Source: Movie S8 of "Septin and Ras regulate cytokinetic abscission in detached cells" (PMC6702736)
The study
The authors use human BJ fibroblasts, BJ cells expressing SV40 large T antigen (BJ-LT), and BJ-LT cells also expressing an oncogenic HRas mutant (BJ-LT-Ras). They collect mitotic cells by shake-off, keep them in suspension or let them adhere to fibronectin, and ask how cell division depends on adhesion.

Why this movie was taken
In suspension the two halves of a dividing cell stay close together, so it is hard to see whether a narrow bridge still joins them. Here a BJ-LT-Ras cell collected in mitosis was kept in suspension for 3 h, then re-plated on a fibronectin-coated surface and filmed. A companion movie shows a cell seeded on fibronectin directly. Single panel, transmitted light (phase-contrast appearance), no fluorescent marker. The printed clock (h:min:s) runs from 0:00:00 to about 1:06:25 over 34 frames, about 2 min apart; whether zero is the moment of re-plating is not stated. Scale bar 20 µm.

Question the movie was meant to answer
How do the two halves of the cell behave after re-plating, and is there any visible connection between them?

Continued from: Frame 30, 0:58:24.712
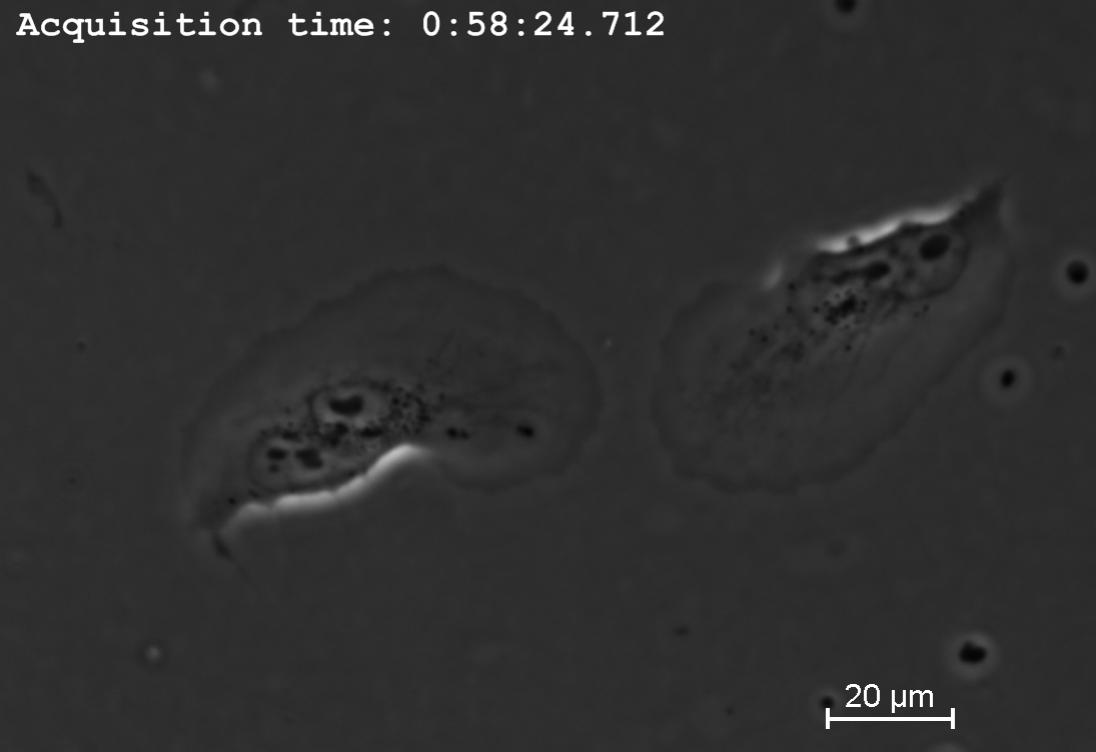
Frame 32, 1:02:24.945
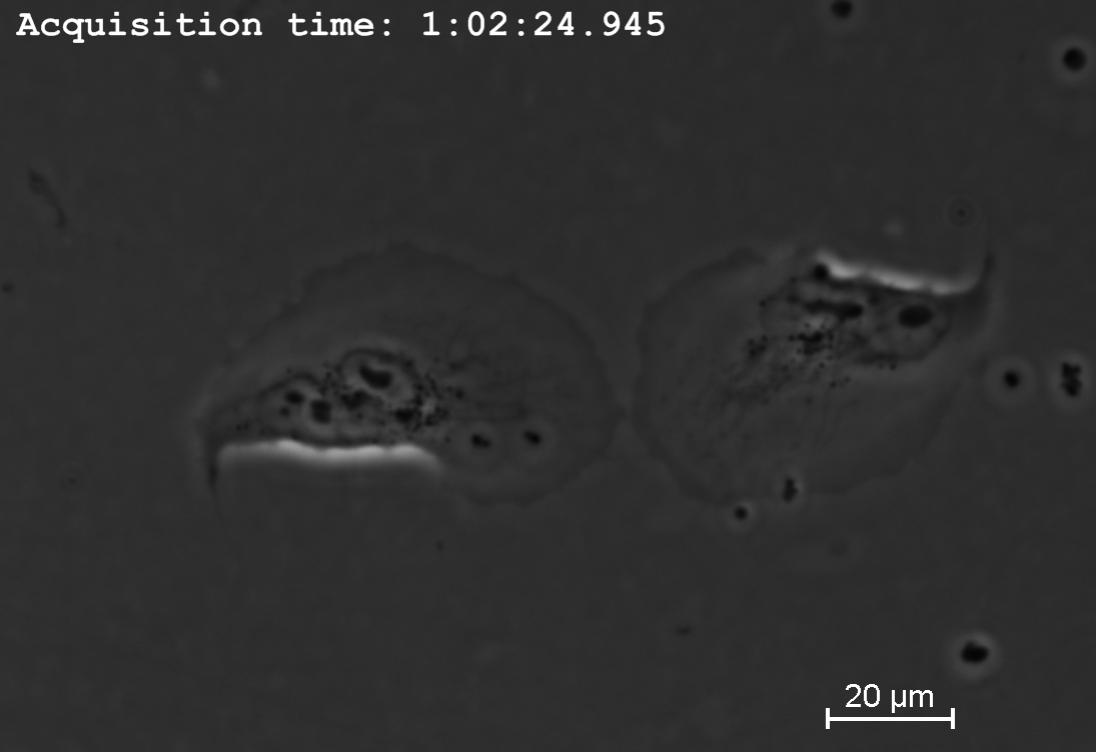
Both sisters are turning as well as approaching, in the same sense, and each nuclear region turns with its contractile rear. The steep rim swings by roughly 20–30° in each cell, and the line between its nucleolus-like bodies by about 25°. In both, the tail tip withdraws about 10–11 µm at an even pace while the rim's end beside the near lobe hardly retreats. Actomyosin is therefore probably pulling in failing far-end adhesions around a better-held end, while the nuclei are carried along by the contracting cell body.

Protrusion helps the turn: at that held end, each cell's thin lamella advances, by about 2–3 µm in the cell with two dark bodies in its lobe and about 5 µm in its sister, whose last rim fragment disappears.

The facing lobes each gain about 3 µm, narrowing the gap from about 9 to 2 µm, and the nuclear regions come about 10 µm closer. Fine contact may be starting, but phase halos blur the gap. Any contact would be new, not a surviving division bridge.

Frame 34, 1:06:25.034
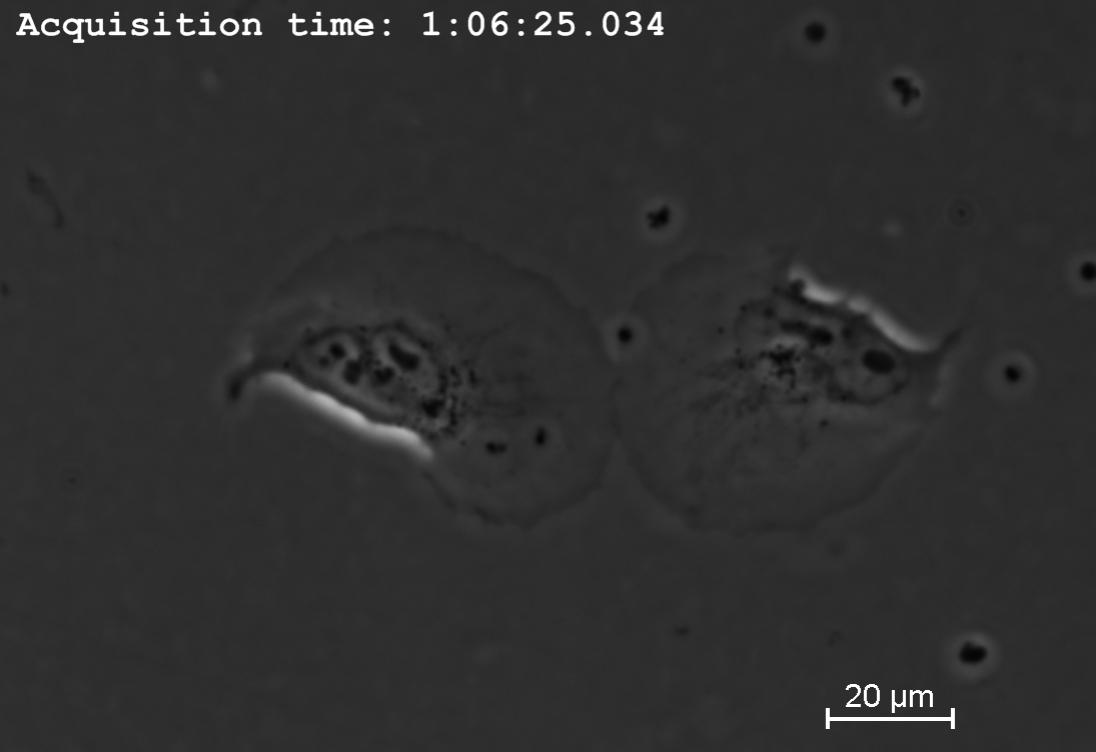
The sisters meet: their facing lamellae abut by 1:04:24 and remain pressed together over a short stretch at 1:06:25. Only the sister without the two dark bodies closes the remaining gap, by about 3 µm; its partner's edge there barely moves, although its free edges still gain 2–3 µm. That is compatible with local contact inhibition, but one stalled interval is weak evidence, and phase contrast cannot distinguish touching from slight overlap.

Both cells continue turning in the same sense, their steep rims swinging about 15–25°. Each tail tip draws in about 13–15 µm while the rim's near-lobe end shifts only a few micrometres, again consistent with actomyosin pulling failing far-end adhesions around a firmer grip. The nuclear regions come about 11 µm closer, carried by the cell bodies.

The particle beside the junction is probably debris, not a midbody. The movie therefore ends with two independently motile sisters: thin strands joined them early and were lost, and no bridge with a midbody swelling was ever drawn out between them. Whether abscission was already complete, or a remnant bridge ruptured, remains unresolved.

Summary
A spread fibroblast moves by coupling two processes: actin-driven protrusion at the front, and actomyosin contraction with adhesion release at the rear. At 0:00 both halves had already spread on fibronectin, with their shared border still in contact. From about 2 to 24 min their inner margins withdrew as contractile rears and opened a gap crossed by several thin strands. The central one was lost between 8:24 and 10:24. A flank tether stretched until at least 18:24 and was gone by 22:24. A third, drawn from the last contact on the opposite flank, was still faintly traceable at 22:24 and absent at 24:26. From 24 to 34 min each sister shortened its tail and became a polarised, independently migrating cell. From about 28 min the lower sister protruded where its steep rim had relaxed. Repeated release of trailing adhesions swung both cells round, so separation stalled by about 50–54 min. They then approached, and their lamellae met by 1:04:24. Contraction, adhesion and Rac activity are inferred; only shape and movement were seen.

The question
The halves behave as two motile cells after re-plating: they pull apart, polarise and later meet again. Visible connections were thin (about 1 µm), multiple and short-lived, and none remained after 22:24. None showed a midbody swelling, two flank ties reduced to one, and similar fibres later trailed from margins facing no sister; most were therefore probably retraction fibres. The companion BJ-LT-Ras cell seeded directly on fibronectin looks different: its halves stay joined by a single bridge with a dense swelling nearly 3 µm wide, stretched over about 30 µm and still present after about an hour. Another adherent BJ-LT-Ras cell kept its bridge for about 2 h. The absence of such a bridge here favours abscission having been completed in suspension, but does not prove it. In non-transformed BJ cells, 3 h in suspension dissolves the midbody and traction then ruptures the remaining bridge, with only about 60% divided 9 h after re-plating [PMC5823655]. A midbody-free remnant could therefore look like the central strand, although that strand was lost within about 10 min of the clock's start.

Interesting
1. Both sisters turned clockwise as displayed, by about 200° and 180° between 18:24 and 1:06:25. This could reflect chiral actin organisation, or tails left at opposite flanks by the hinge-like separation. Confined human foreskin fibroblasts swirl their actin counter-clockwise [PMC6432717], so chirality alone is not an obvious match, and one pair cannot establish a bias. Score handedness in many pairs and in isolated cells, with and without formin inhibition.

2. Each sister finally appears to have two nucleus-like outlines. They could be separate nuclei, from a binucleate mother or faulty segregation, or lobes of one nucleus. Confidence is low without DNA or lamin markers. Follow labelled histone and lamin from mitosis onward, and compare suspended with directly plated cells.

3. Stretches of steep rear rim repeatedly became thin lamella within minutes (28:24, 54:24, 58:24). Local loss of RhoA–myosin activity may permit Rac-driven protrusion. The conversion is clear; the mechanism is a guess. Image RhoA and Rac biosensors, and locally photoactivate either GTPase at the rim.

